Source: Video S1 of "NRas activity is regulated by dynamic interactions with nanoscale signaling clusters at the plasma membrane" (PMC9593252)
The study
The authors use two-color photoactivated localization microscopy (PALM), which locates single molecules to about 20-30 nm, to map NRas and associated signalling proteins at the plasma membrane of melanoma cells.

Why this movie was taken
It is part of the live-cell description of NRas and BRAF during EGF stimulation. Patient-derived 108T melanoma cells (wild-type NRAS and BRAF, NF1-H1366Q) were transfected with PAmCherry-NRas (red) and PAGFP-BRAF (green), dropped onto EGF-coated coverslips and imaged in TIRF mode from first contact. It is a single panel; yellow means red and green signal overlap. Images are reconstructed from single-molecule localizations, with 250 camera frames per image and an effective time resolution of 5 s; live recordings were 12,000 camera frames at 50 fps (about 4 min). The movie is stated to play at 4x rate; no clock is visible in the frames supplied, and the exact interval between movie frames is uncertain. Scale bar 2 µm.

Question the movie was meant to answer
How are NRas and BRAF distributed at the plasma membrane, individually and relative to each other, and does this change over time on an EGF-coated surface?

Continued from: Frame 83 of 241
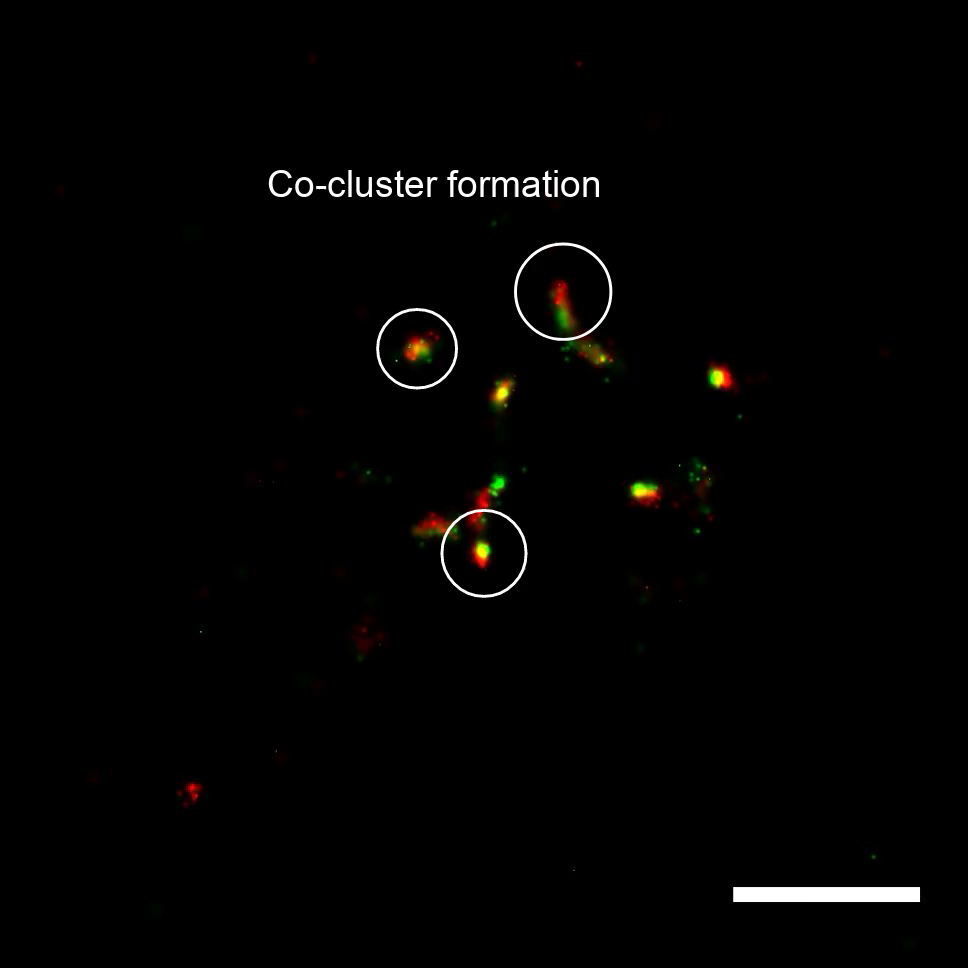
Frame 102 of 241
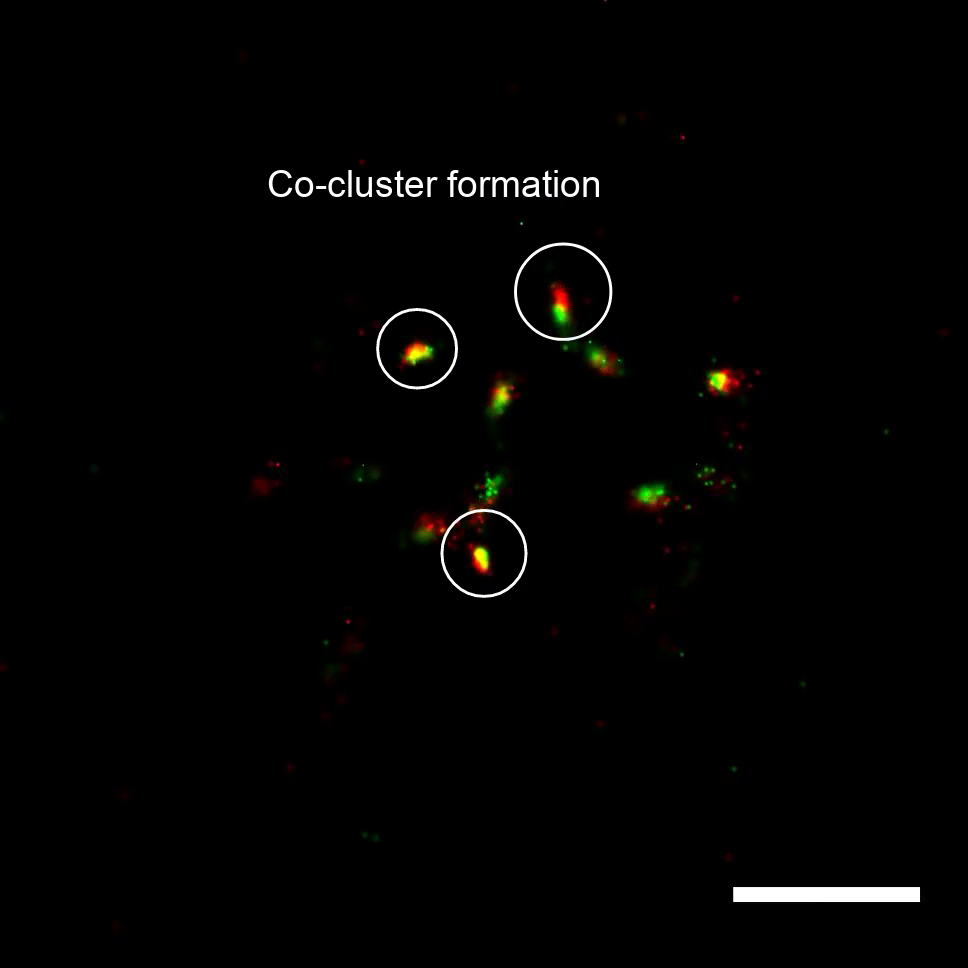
The cell now concentrates NRas and BRAF at the two later-circled sites as well, but with different arrangements. In the left patch, overlap builds into a brighter mixed core, loosens briefly, then returns, so this assembly is still unstable. At the upper site, BRAF gathers against NRas, and the two meet at a narrow border rather than mix. The site's length only fluctuates, between about 0.4 and 0.6 µm, and the fold's extension stays occupied by both proteins, so density builds locally rather than through retraction of the fold. The ridge-end cluster persists while the ridge above it thins and its BRAF-rich end scatters.

Both of the first circled clusters now loosen. In the lower one, most dense NRas disappears while BRAF stays, so its mixed core gives way to a BRAF-rich patch with sparse NRas around it. This ordering argues against BRAF release after Ras-GTP hydrolysis as the main cause, though unequal bleaching could mimic it. In the upper one a mixed core remains, but NRas and BRAF pull apart on opposite sides, their centres moving from about 0.04 to 0.08 µm apart. Dissolution is local, since the newer clusters hold, and the two sites are taking different routes. The distant NRas-only spot vanished early, consistent with a brief touchdown or blinking.

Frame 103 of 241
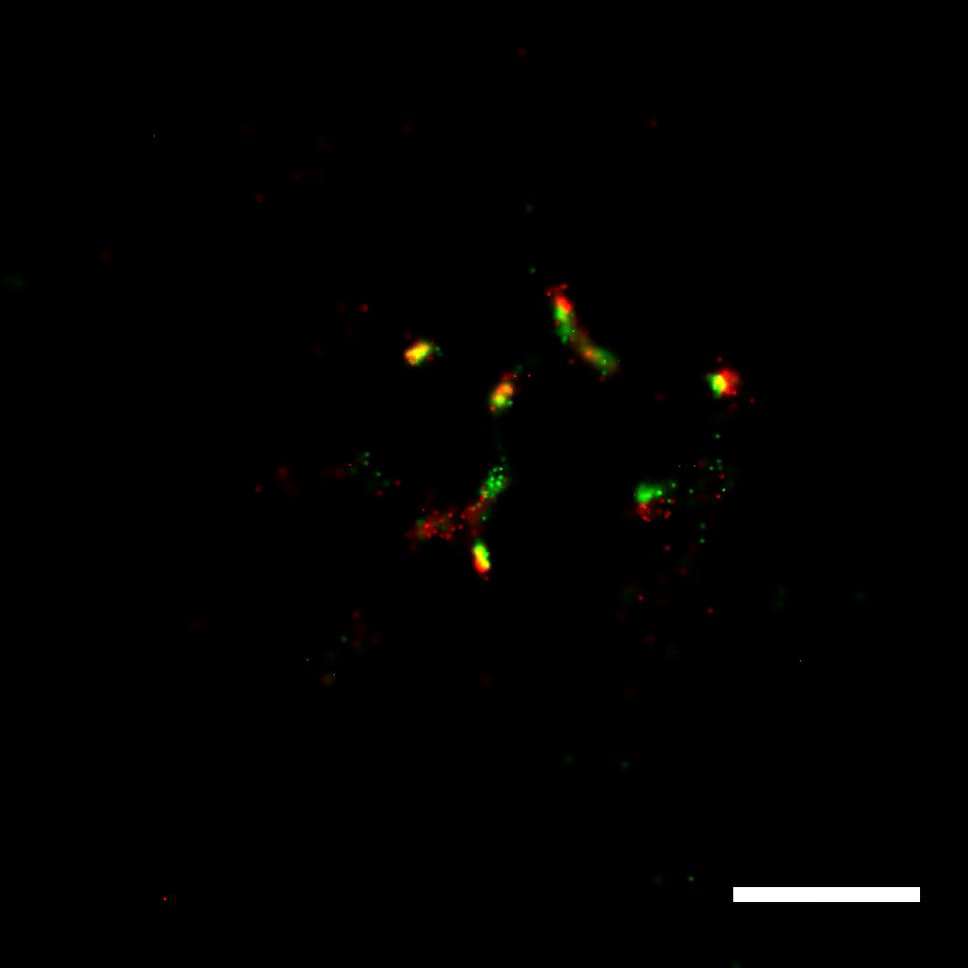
The cell makes no new NRas-BRAF assembly in this single step, but the upper site again shows itself as one long fold. BRAF now runs from beside the NRas tip into the mixed extension, giving a nearly continuous arc of about 1.1 µm, so the dense tip is probably a local concentration within a fold that stays in contact. NRas still holds the tip, so the segregated arrangement outlasts these changes in density.

NRas-rich molecules now link the ridge's BRAF-rich upper end, its left neighbour and almost the ridge-end cluster in a Y shape, strengthening the case for one branched fold. The ridge-end and left co-clusters keep their mixed cores.

In the loosening lower cluster, BRAF and sparse NRas lie largely side by side, whereas its upper neighbour keeps a mixed core with NRas displaced to one side. Loss of overlap therefore need not mean that either protein has left the membrane, although one step cannot show lasting separation.

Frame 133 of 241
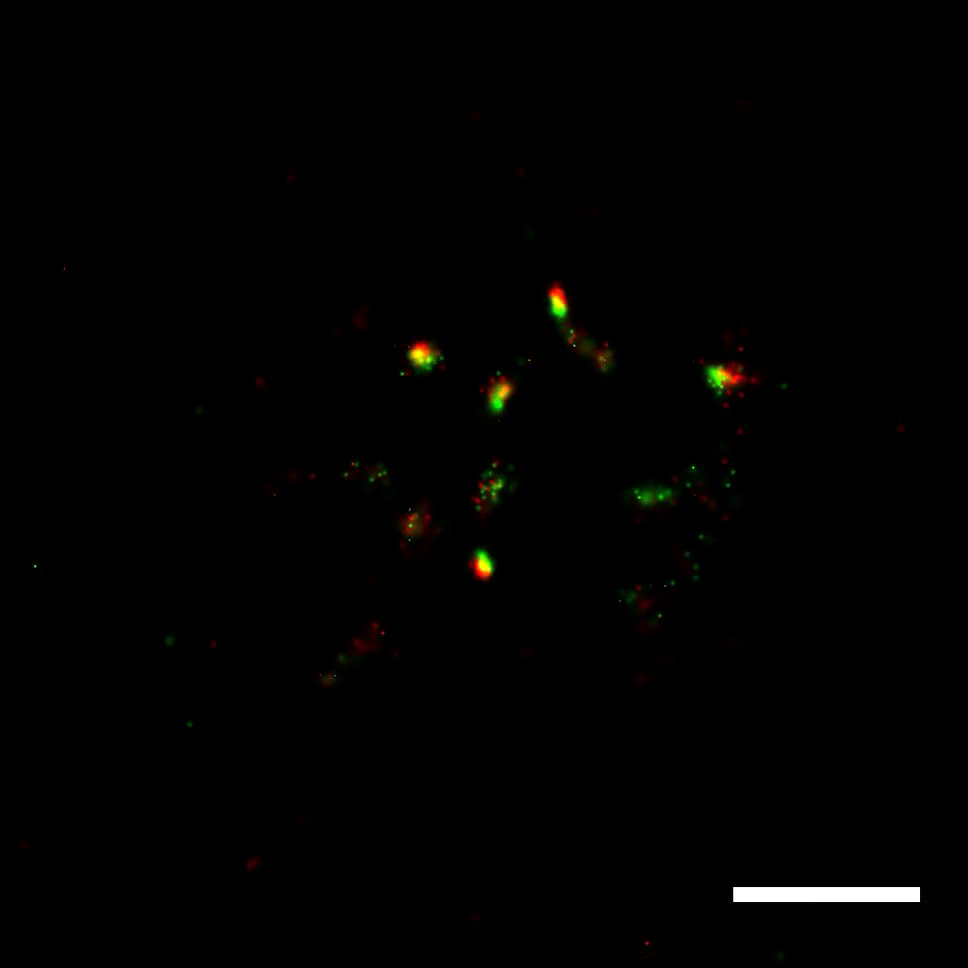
The cell is losing both of its first circled co-clusters, but in different ways. The lower one briefly regains a mixed core, then loses most of its NRas, while BRAF thins into a dim streak about 0.5 µm long. The upper one resolves into BRAF and NRas lying side by side with only a narrow overlap, their centres now about 0.11 µm apart, while the amount of both proteins detected there is maintained or rises. Signal loss at one and demixing without loss at the other suggest that membrane departure or bleaching, and lateral rearrangement, can each end an assembly.

The ridge-end cluster persists as its links to the thinning ridge and left neighbour become sparse. The upper site holds a compact NRas tip with BRAF below and a clearer overlap between them, while its extension fades. Density probably concentrates locally, though membrane lifting could also clear the extension. The left co-cluster stays tightly mixed until a late loosening, too brief to call dissolution.

Faint NRas and BRAF patches recur below. The one on the right suggests new, weak membrane contact, whereas the one on the left lies where an NRas-rich patch faded soon after touchdown, so the cell is still only weakly sampling an old contact there.

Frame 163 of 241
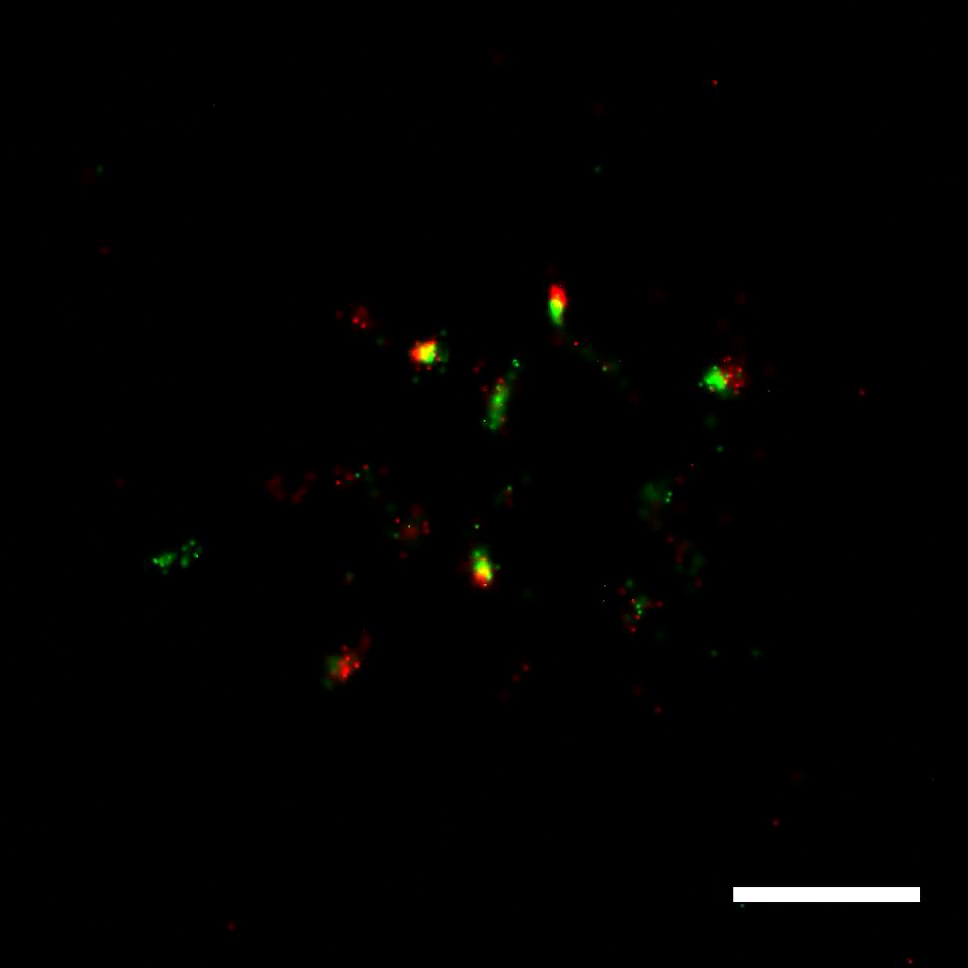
The cell strengthens some NRas-BRAF assemblies while letting another contact loosen. The left co-cluster recovers its mixed core, so its loosening at the last note was transient, and it then gains both proteins, its dense NRas zone widening from about 0.21 to 0.26 µm. The ridge-end cluster also gains NRas and BRAF more modestly, and the upper site stays compact.

Between the left cluster and the ridge, a compact mixed site spreads early. Its overlap then fluctuates until it becomes a BRAF-rich streak about 0.7 µm long with few NRas molecules. This again argues against BRAF leaving first. Uniform NRas bleaching is unlikely, since NRas increases in the neighbouring clusters; local demixing or a tilting fold fits better.

The upper of the first circled clusters briefly regains overlap, then BRAF and NRas separate again and stay side by side, with NRas becoming sparser. This strengthens the case for lateral rearrangement. The lower one thins further, as does the ridge's middle.

Below, the weak left-hand contact gathers late into an NRas-rich patch with BRAF on one flank, probably as membrane settles closer. The isolated BRAF patch at far left has only just appeared.

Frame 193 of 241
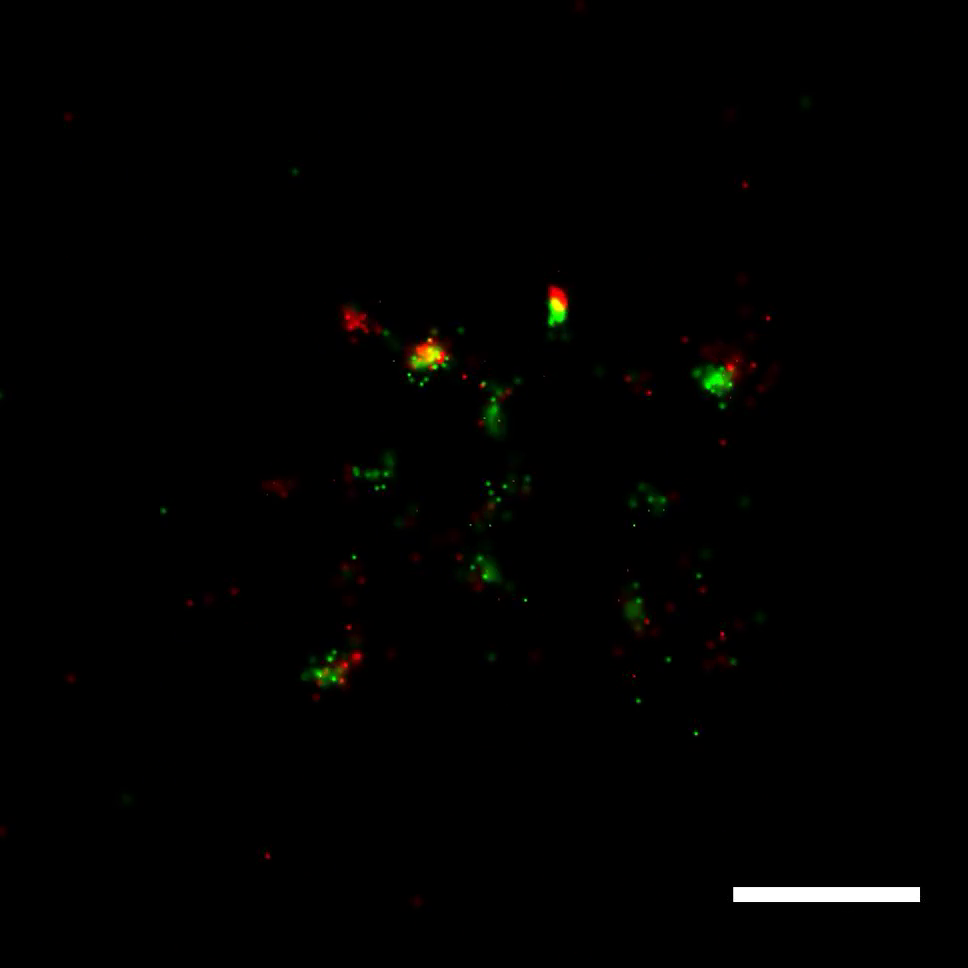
The ridge-end NRas-BRAF assembly now comes apart, so the compact spot that formed earlier was reversible. Its mixed core loosens and stretches along the ridge, briefly regains overlap, then thins to a dim, BRAF-rich patch with little NRas. Once the core has largely gone, scattered molecules, mainly BRAF, recur somewhat more often in the ridge's sparse middle. Outward spread along the fold may contribute, but the recovery there is small beside what the core loses, so membrane lifting, endocytosis or bleaching probably removes most of the signal. NRas again dwindles more than BRAF, as at the first lower cluster.

Dissolution remains local: the upper site stays compact, with NRas and BRAF meeting in a narrow overlap, while the left co-cluster keeps its mixed core but broadens late. Beside it, NRas gathers into a nearly BRAF-free patch, so NRas density alone does not ensure BRAF accumulation.

The streak between left cluster and ridge temporarily regained NRas, so its earlier demixing was not final. The lower-left contact strengthens and stays mainly NRas-rich, with BRAF prominent only at the very end, too briefly to call a trend. The far-left BRAF patch vanished at once, consistent with a brief touchdown or blinking.

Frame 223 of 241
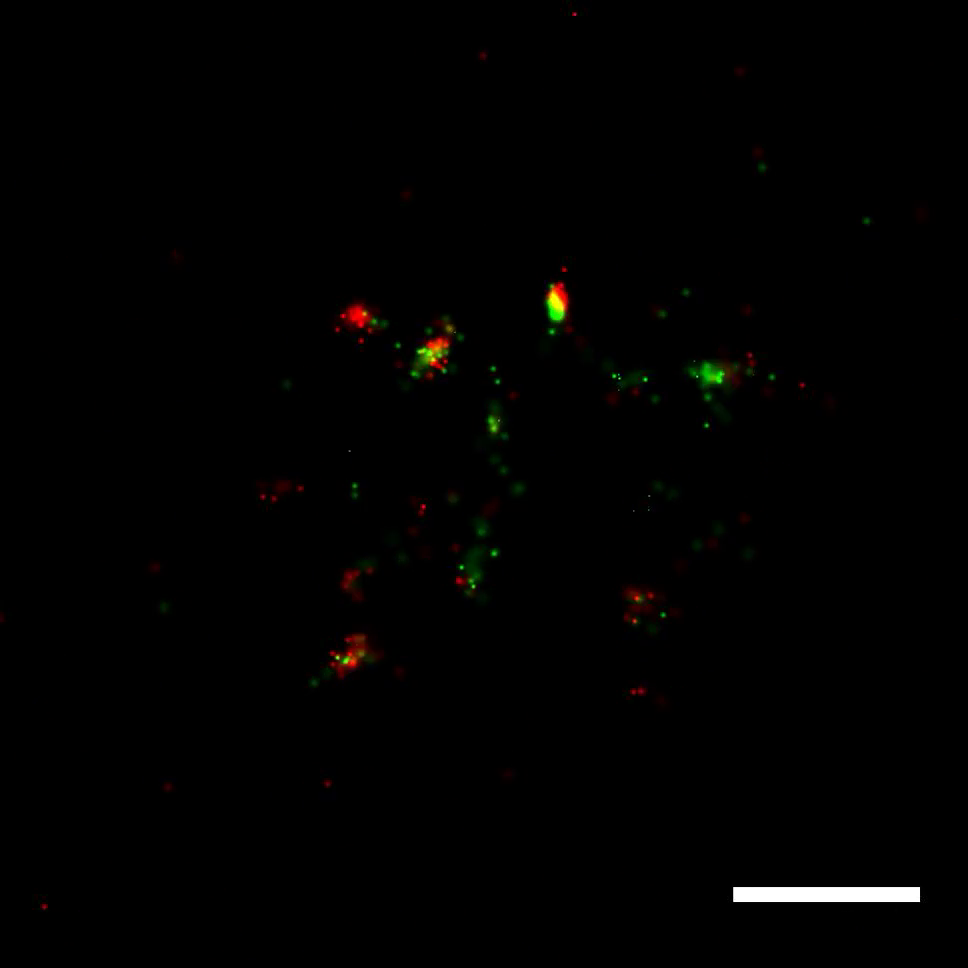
The cell's NRas-BRAF assemblies now diverge: the upper site grows while overlap breaks down in the left co-cluster. At the upper site, NRas and BRAF both accumulate and their shared zone enlarges by roughly a quarter, about in step with the two proteins' own areas, while NRas stays at the tip and their centres stay about 0.12 µm apart. More membrane or more molecules at this contact explains this better than progressive interpenetration. The left co-cluster keeps its mixed core until late, then frays into NRas-rich and BRAF-rich parts, with overlap flickering back at times. The neighbouring NRas patch becomes denser yet recruits little lasting BRAF.

The lower-left contact stays NRas-rich and keeps gaining NRas. Small NRas patches also gather nearby, one only temporarily, and the weak contact to the right swings between BRAF-rich and NRas-rich. NRas thus accumulates at several sites while others lose it, so global NRas bleaching cannot explain the local losses. The BRAF-rich remnant of the upper first circled cluster loses most of its remaining NRas. The ridge's dim, BRAF-rich remnants do not recondense, so its dissolution lasts through this interval.

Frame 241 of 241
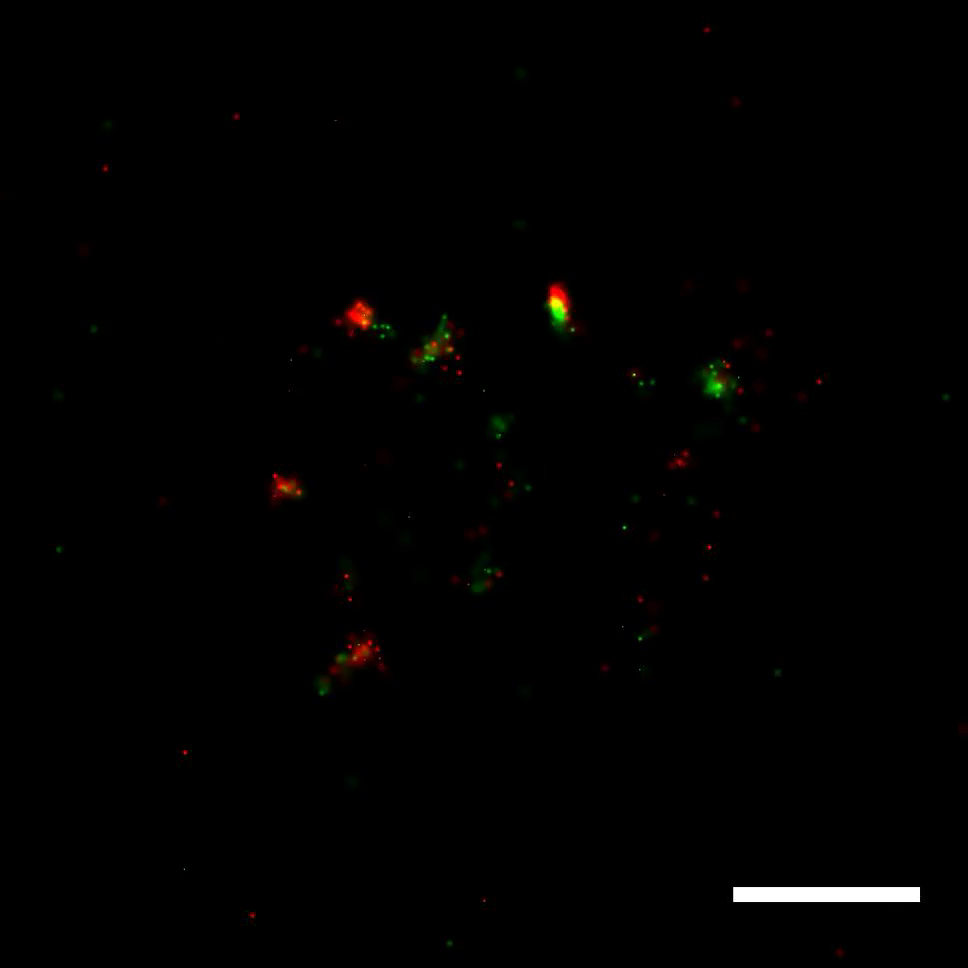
The cell ends the recording with NRas and BRAF still confined to a few small contacts, where their arrangement keeps changing. The upper site persists with NRas at its tip and BRAF below. Its shared zone fluctuates within its earlier range, and a narrowing in the last couple of frames is too brief to call a trend. The left co-cluster loosens, briefly regains a mixed core more than once, and ends dim and frayed.

As it frays, the neighbouring NRas patch gains BRAF for the first time. BRAF molecules repeatedly appear on the side facing the left cluster and in the gap between them, and in several late frames part of the patch is mixed. BRAF joining an established NRas patch is the order expected of recruitment, but molecules shifting along a shared fold would look similar, and the final frame is less mixed again.

The BRAF-rich remnant of the upper first circled cluster briefly gains a compact NRas-BRAF overlap, then becomes BRAF-rich again, whereas the ridge's remnants do not recondense. NRas gathers into a small patch at far left with little BRAF, while the weak lower-right contact scatters.

Overall, co-clusters form and dissolve locally, but dissolution wins: NRas and BRAF overlap less across the contact area than in the first half of the movie, although both remain detectable. Membrane shape, lateral rearrangement and sparse sampling probably all contribute; this movie cannot separate them or establish EGF as the cause.

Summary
NRas is anchored to the inner leaflet of the plasma membrane. In other work, EGF receptor signalling loads it with GTP, and it then recruits BRAF from the cytosol. Here, both proteins appear mainly in a few patches and a ridge, probably where membrane folds touch the glass. Neighbouring frames share almost no individual molecules, so each frame is an essentially separate sample. The clock stays uncertain: a frame is about 1 s if the movie spans the stated 4 min recording, but about 5 s if each really holds 250 separate camera frames.

Two dense co-clusters first contract, until about frame 43 for the lower, which then jumps wider, and frame 60 for the upper. From about frames 75-85 both loosen. Meanwhile the ridge's lower end and an uncircled site above it condense (frames 57-82), and the left and upper sites concentrate by about frame 100. By frame 133, one early co-cluster has lost most of its NRas, and in the other the proteins lie largely side by side. The left co-cluster grows until about frame 200, the ridge-end cluster dissolves between about frames 165 and 193, and the left one frays from about frame 210. At the end, the upper site persists, an NRas patch beside the left cluster gains some BRAF, and other contacts are BRAF-rich, NRas-rich or sparse. Broad cell spreading is not seen.

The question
The movie answers this partly. It clearly shows that NRas and BRAF occupy discrete, submicrometre patches with overlap, side-by-side segregation or one protein dominating (frames 1, 39 and 83). This arrangement changes: co-clusters form (frames 57-102) and disperse (75-133 and 163-241). The balance also shifts. NRas-BRAF correlation over the contact area stays near 0.87 until about frame 80, then falls to about 0.6 after frame 200, while the total signal of each protein changes little. This holds when about 20 frames are pooled, so sparser sampling alone does not explain it. In the same cell line, co-clustering of NRas with another effector, PI3K, also declines yet persists over minutes (PMC12692423). My early fiducial reading of the first two clusters was probably wrong.

The movie cannot show whether shared patches mean binding or signalling, or whether EGF drives the changes. It shows one cell without an EGF-free control. Membrane height, activation and bleaching all affect detection, and uneven membrane can mimic clusters (PMC11217499).

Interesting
1. The upper site keeps NRas at one tip and BRAF beside it throughout, although their overlap varies. This could reflect distinct subdomains within one fold. I am confident of the pattern: the ridge-end cluster has the reverse order at frame 133, and the lower early co-cluster shows an offset of only about 10 nm, which argues against a uniform channel offset. The cause is unknown. Swapping fluorophores and adding a membrane marker with axial super-resolution would test it.

2. NRas dwindles more than BRAF at several dissolving sites, while NRas accumulates at others, such as the lower-left contact. BRAF might be held by other lipids or proteins, or by endogenous, unlabelled Ras. I am moderately sure of the pattern but not of the mechanism, since local PAmCherry depletion could mimic it. Fluorophore swaps, single-molecule tracking and a Ras-binding-deficient BRAF would help.

3. An uncircled site between the left cluster and ridge is sparse at frame 39, compact and mixed at frame 83, and dim and BRAF-rich at the end. Fixed contacts may therefore host transient assemblies. I am fairly sure of the sequence. Imaging membrane and EGF receptor together, with and without EGF, could separate signalling from contact.

